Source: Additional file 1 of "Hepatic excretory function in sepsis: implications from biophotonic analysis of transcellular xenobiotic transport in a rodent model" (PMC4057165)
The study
The authors induce polymicrobial sepsis in male Wistar rats by injecting a stool suspension into the peritoneum (sham rats get saline) and use fluorescence imaging to study how the liver handles injected dyes.

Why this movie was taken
It follows the dye DY635, which is cleared mainly through liver and bile, in the exposed liver of one living, anaesthetised sham rat (left, "Sham") and one septic rat (right, "Sepsis"), 15 hours after the insult. Blue is hepatocyte autofluorescence (NADH, DAPI filter set) and shows liver architecture: blue areas are hepatocytes, black areas are sinusoids. DY635 is recorded with a CY5 filter set; the yellow to whitish overlay is presumably this dye, though the caption does not name its colour. Intravital epifluorescence microscopy, x40 objective; the same region is imaged before intravenous dye (0') and every 5 min to 30'. No scale bar is visible.

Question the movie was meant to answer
Where is DY635 signal in the liver tissue over time after injection, and does this differ between the sham and septic animal?

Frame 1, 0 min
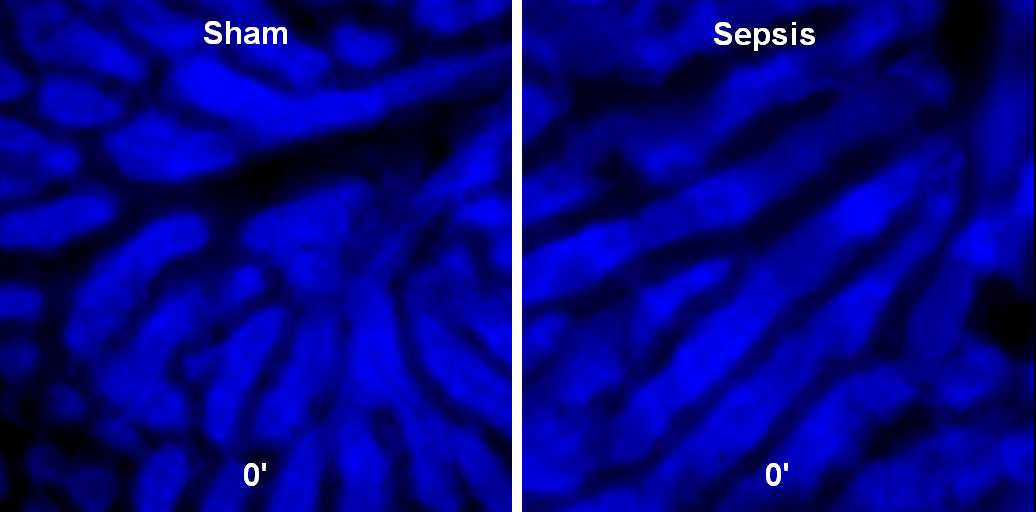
The liver is working here as a two-sided filter: hepatocytes, stacked in plates one or two cells thick, take solutes from sinusoidal blood on one face and export them into bile canaliculi, the narrow channels sealed between neighbouring hepatocytes. From other work, DY635 is recognised by the basolateral carriers OATP1B1 and OATP1B3 (PMC4268698), and organic anions of this kind typically leave across the canalicular membrane by ATP-driven pumps such as Mrp2. Sepsis could therefore fail the liver at delivery, uptake or excretion, and following where DY635 sits over time can help separate these steps.

Before injection, neither animal shows DY635 signal. The dye channel is perfectly black in both, without even camera grain, so it was probably left out or clipped, and this image cannot show how much background the tissue gives in that channel. NADH autofluorescence marks hepatocyte plates in both livers, with dark sinusoids running between them. In the sham liver, plates and sinusoids converge on a wider dark channel, probably a venule; in the septic liver, long near-parallel plates run toward dark spaces at the field's edge. The septic sinusoids are still visible as open lanes, although blood flow cannot be judged from this frame. Canaliculi are not resolved without dye. NADH brightness varies along plates in both animals, which could reflect redox state but also focal depth, and the differing plate layout probably reflects lobular position rather than sepsis.

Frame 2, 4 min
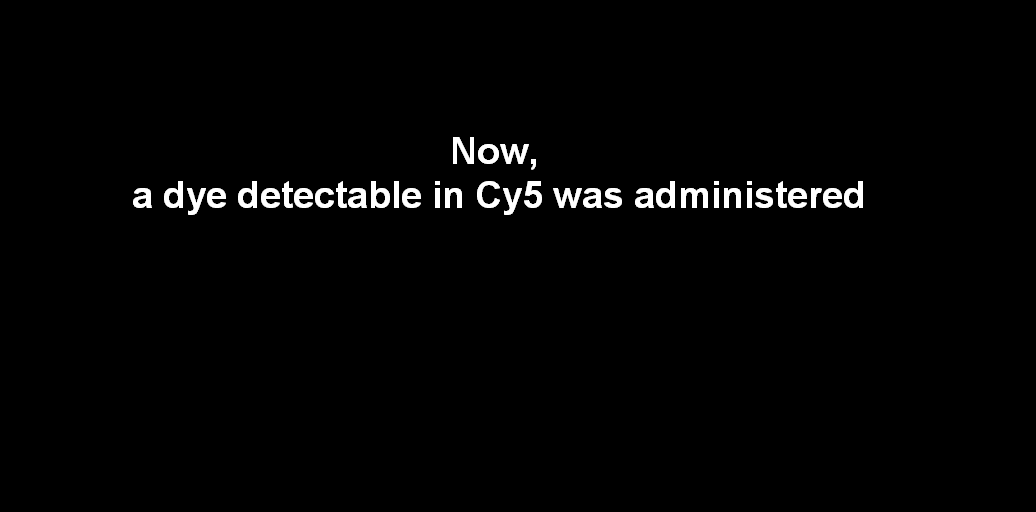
Both livers now receive intravenous DY635, but no tissue is shown: a title card announcing the dye stands in for the images, so neither liver's response can be read here. The card marks the step between the 0' baseline and the first post-dye image, and its 4 min label should not be taken as a measured time after injection.

From other work, an intravenous organic anion reaches the sinusoids within seconds to a minute or so, partly bound to albumin, and crosses the fenestrated endothelium to the hepatocyte's basolateral membrane. Sinusoidal filling and the start of uptake are therefore probably over before the next image, and imaging every 5 min would miss them. What the next images can test is where dye has accumulated: dye lingering in sinusoids would suggest slow uptake, dye held in hepatocytes would suggest slow export, and thin bright lines between hepatocytes would indicate canalicular secretion.

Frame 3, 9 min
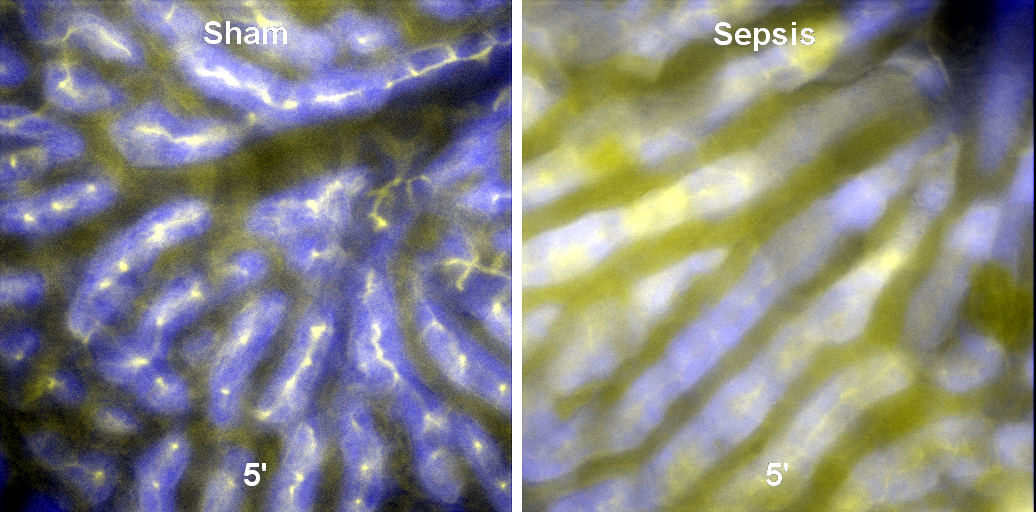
By 5 min on the movie's own clock, the sham liver has already carried DY635 across its hepatocytes into bile. The dye is concentrated in thin, branching lines and dots along the middle of the plates, where canaliculi run between neighbouring cells, seen lengthwise or end-on. Transfer is fast but not finished: hepatocyte bodies still show about 60% and sinusoids about 40% of the canalicular brightness, though part of that haze is out-of-focus light.

The septic liver has received dye, since its sinusoids are filled with it, which argues against complete failure of delivery, though flow rate remains unknown. Its hepatocytes have taken dye up too: the plates are already brighter than the sinusoids beside them, which look more strongly stained only because they lack NADH signal. The hepatocyte signal is diffuse and uneven, with only scattered faint lines suggesting canaliculi. Dye held in hepatocytes with so little in canaliculi points to impaired export, probably through withdrawal of Mrp2: in rats 15 h into the same kind of peritonitis, Mrp2 was found in vesicles beneath the canalicular membrane (PMC3496669). The sinusoidal dye leaves slower uptake or reflux open as well. Out-of-focus light could exaggerate the dye inside hepatocytes, and display settings differ between the panels, so brightness cannot be compared directly between the animals.

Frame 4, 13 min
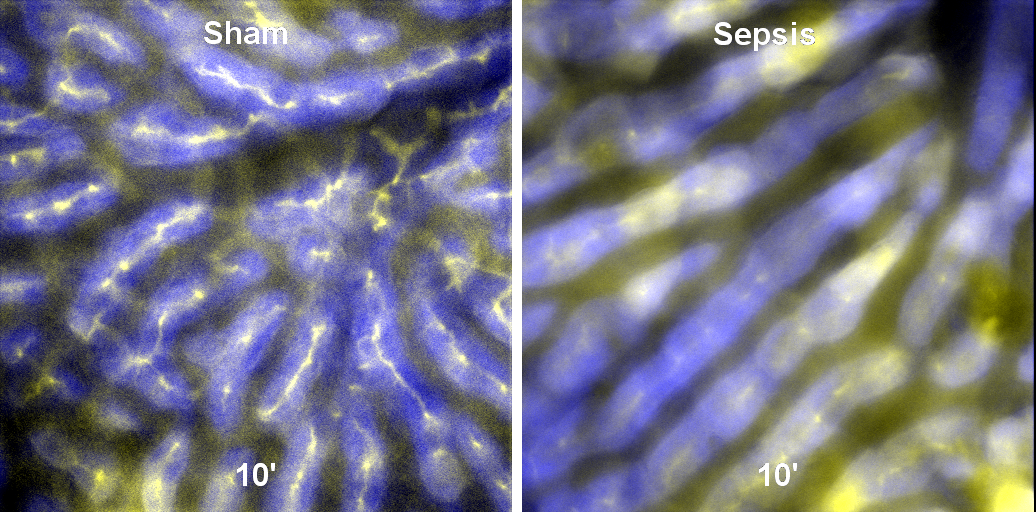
The septic liver is now losing dye from its blood. DY635 in its sinusoids falls by about 30% between 5' and 10' on the movie's clock, further in the sinusoids away from the lower edge, so plasma clearance is under way rather than blocked. Most hepatocyte regions also lose diffuse signal, but a minority gain it: a few cells at the upper border brighten, and a group at the lower edge rises to the top of the display range. These cells are probably still loading dye while neighbours unload or leak theirs. Small spots and short faint lines now stand out within plates, probably canaliculi receiving some dye, but no continuous network forms. Export therefore seems weak and uneven from cell to cell. Falling sinusoidal dye could also reflect removal elsewhere, such as the kidney.

The sham liver keeps its dye in canaliculi, which stand out a little more from the hepatocyte bodies and trace more continuous lines along the plates. Ongoing secretion probably explains the gain in contrast. The sham image is also grainier, as if its display had been stretched, so the true amount of dye may already be falling although its brightness barely changes. A patch at the lower edge, covering hepatocytes and the space between two plates, first becomes bright here.

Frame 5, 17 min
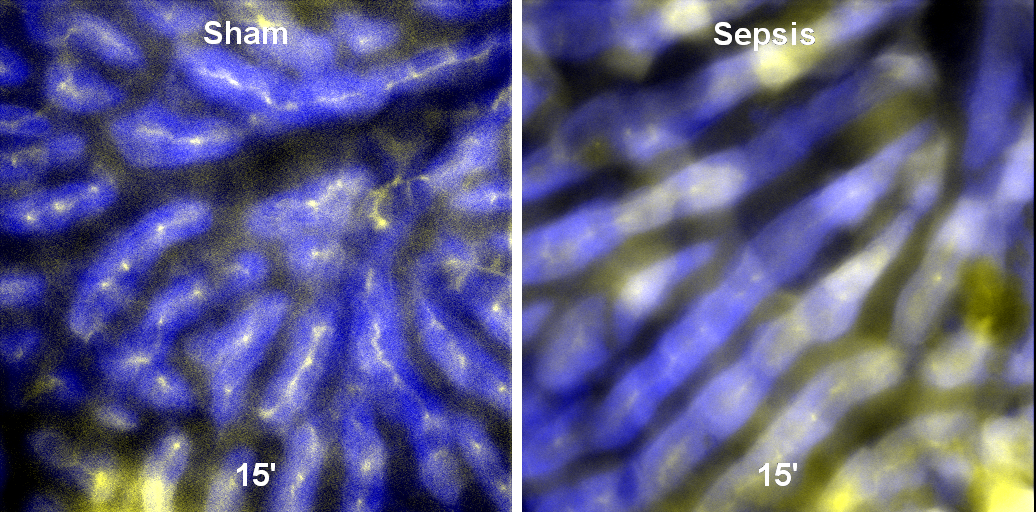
The sham liver is now emptying its bile network. DY635 still marks the canaliculi, but between 10' and 15' on the movie's clock many lines thin, dim and break into dots, losing about a quarter of their brightness, while sinusoidal residue drops by about 40%. The image grain rises again, so display stretching probably hides part of the loss. Bile flow is probably carrying dye away faster than hepatocytes, with little left to take up, can replace it. The bright patch at the lower edge holds its signal while other plates dim. It takes in the space between two plates as well as hepatocytes, so it may be dye retained there or out-of-focus signal rather than slow hepatocytes alone.

The septic liver keeps clearing its blood, but its hepatocytes lag behind. Sinusoids darken further, by about 40% away from the lower edge but under 20% near it, while plates lose only about an eighth. Largely the same hepatocytes stay bright beside dim neighbours, and at least one at the upper border goes on brightening as the sinusoids fade, so it is still gaining dye faster than it loses it. This persistence suggests lasting differences in transport between cells, although lower sinusoids still hold dye that could sustain uptake. The canalicular spots stay in place without joining into a network. Retention as blood levels fall strengthens the case for impaired export, but reduced bile flow could also contribute.

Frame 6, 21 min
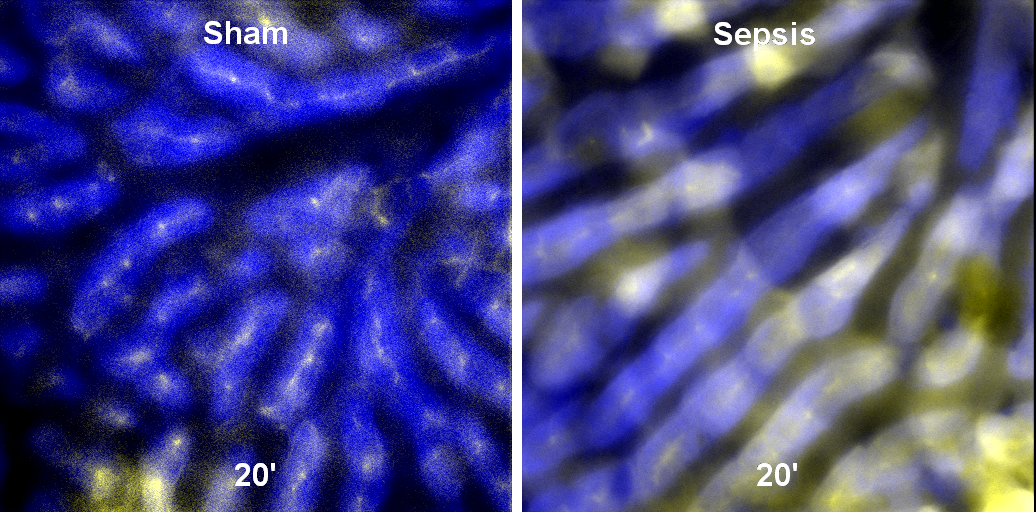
The sham liver has almost finished clearing visible DY635, while clearance in the septic liver has slowed to a crawl. In the sham animal, sinusoids and the central vessel lose most of their remaining haze between 15' and 20' on the movie's clock, reaching the black floor of the display, so a small residue could remain unseen. Canaliculi lose over 40% of their brightness and fade to faint lines and dots. With little dye left in blood, hepatocytes probably have little to secrete, so bile washes out what remains. The bright patch at the lower edge dims too, but less than the rest, so clearance there is slower or the signal has another source.

The septic liver changes little: plates lose about 4% of their signal and sinusoids about 12%, with those toward the lower edge almost unchanged. The same hepatocytes stay bright beside dim neighbours, with sharp steps at cell borders, and the bright upper-border cell still brightens slightly. Slow uptake may be roughly balanced by leakage back to blood, with little net export into bile. The sharp borders suggest that dye is not equalising between neighbours. One such step also runs on across the sinusoids flanking its plate, so it is not a simple border between two cells. The brightest cells could instead be injured hepatocytes binding dye, which these images cannot exclude.

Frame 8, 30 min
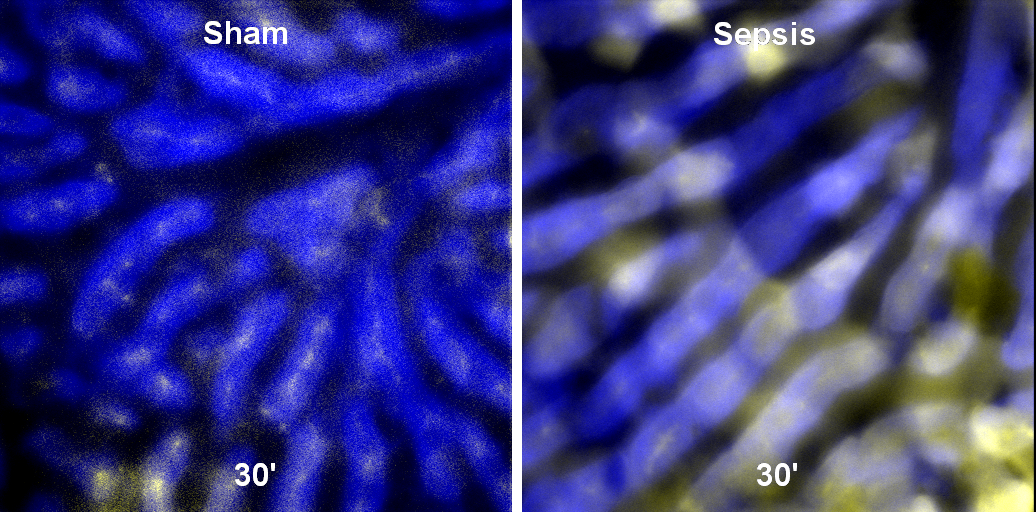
The sham liver has now cleared nearly all its visible DY635, while the septic liver still holds dye in both blood and hepatocytes. Between 20' and 30' on the movie's clock the sham canaliculi do not fade steadily: at 25' fine, continuous lines are still clearly traced while hepatocyte bodies dim further, so the network still carries dye, and only by 30' do they become faint, soft patches. This fits bile washing out the last dye as secretion runs down; slightly sharper focus at 25' and softer focus at 30' exaggerate the contrast. The lower-edge patch still stands out but is dimming.

The septic liver scarcely changes from 20' to 25', then sinusoids and most hepatocytes dim by 30'. The drop is similar in blood and cells, so slow clearance or a shift in background haze could explain it. The brightest cells persist and sinusoids toward the lower edge keep dye. A short streak within one plate brightens at 25' and is gone by 30', perhaps a brief filling of a canaliculus or a focal shift, and the few other canalicular spots fade without a network ever forming. The sharp step across a plate and its flanking sinusoids deepens and moves with the tissue as it drifts, so it belongs to the tissue rather than to fixed uneven illumination. In the plate it coincides with a step in NADH, probably a border between hepatocytes, while its continuation over the sinusoids could be haze from cells above or below.

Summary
Hepatocytes take organic anions from sinusoidal blood and export them into canaliculi. In other work, DY635 is recognised by OATP carriers (PMC4268698), and Mrp2-type pumps typically export such anions. At 0' on the movie's clock, neither liver shows DY635, but the dye channel is blank even of camera grain, so this is a weak baseline. By 5', the sham liver has concentrated dye in canaliculi, with a dimmer haze in hepatocyte bodies and sinusoids. Its canalicular network is most continuous at 10', thins by 15' and is faint at 20'; fine lines are still traceable at 25'. By 30' nearly all visible dye is gone, probably because bile carries it away as the blood supply of dye runs out.

The septic liver has dye-filled sinusoids and diffusely labelled hepatocytes at 5', the hepatocytes already brighter than the blood. By 30' sinusoids have lost about two thirds of their signal but plates only about 40%, and sinusoids clear least toward the lower edge. Canalicular spots and short lines appear without forming a network. Uptake clearly occurs; weak export, slower uptake and leakage back to blood could each contribute to retention, and the movie does not identify the molecular step. In endotoxin-treated rats, uptake of another organic anion was preserved while efflux into both bile and blood fell (PMC9028474), which would favour weak export.

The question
DY635 moves into canaliculi in the sham animal, but stays in sinusoids and hepatocytes in the septic one. The contrast is clearest at 5' and 10': sham plates carry bright canalicular lines, whereas septic sinusoids and hepatocyte bodies hold dye with few such lines. At 20' and 30', the sham liver is largely cleared and the septic liver still retains dye.

The movie answers clearly where the dye is in these two animals, but only partly whether sepsis causes the difference. It shows one animal per group and one field each, with different plate layouts and out-of-focus light. The sham image grows grainier as it dims, as if its display were stretched, so its true clearance is probably greater than it looks; the septic grain does not rise. Brightness should not be compared directly between the animals. The frames suggest impaired excretion but cannot measure uptake, export or bile flow separately.

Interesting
First, from 10' to 30' the ranking of bright and dim septic hepatocytes hardly changes, and at least one cell brightens until 25' while sinusoids fade. This could mean unequal transporter loss, or injured cells binding dye. I am confident of the unevenness, less so of its cause. One sharp step also crosses sinusoids, but it moves with the tissue, so fixed uneven illumination does not explain it. Mrp2 and OATP staining plus a death marker in the same field would test this.

Second, septic sinusoids clear unevenly: those in the upper part of the field away from the edge spaces lose over 90% of their signal from 5' to 30', those toward the lower edge about half. A rounded space at the field's edge, darker than sinusoids in the NADH image, dims along with the nearby sinusoids after 10' and looks strongly stained mainly because it lacks NADH signal. Local differences in blood flow or in uptake could explain the pattern, as could dye-laden cells out of focus. My confidence is good in the pattern and low in the cause. Labelled red cells or a plasma tracer would reveal flow.

Third, a lower-edge sham patch brightens between 5' and 10' and then fades more slowly than other plates. It spans hepatocytes and the space between two plates, so it could be slow-clearing hepatocytes, dye-holding macrophages or out-of-focus signal. My confidence in the cause is low; fixed display scaling, optical sectioning and a Kupffer-cell marker would help.

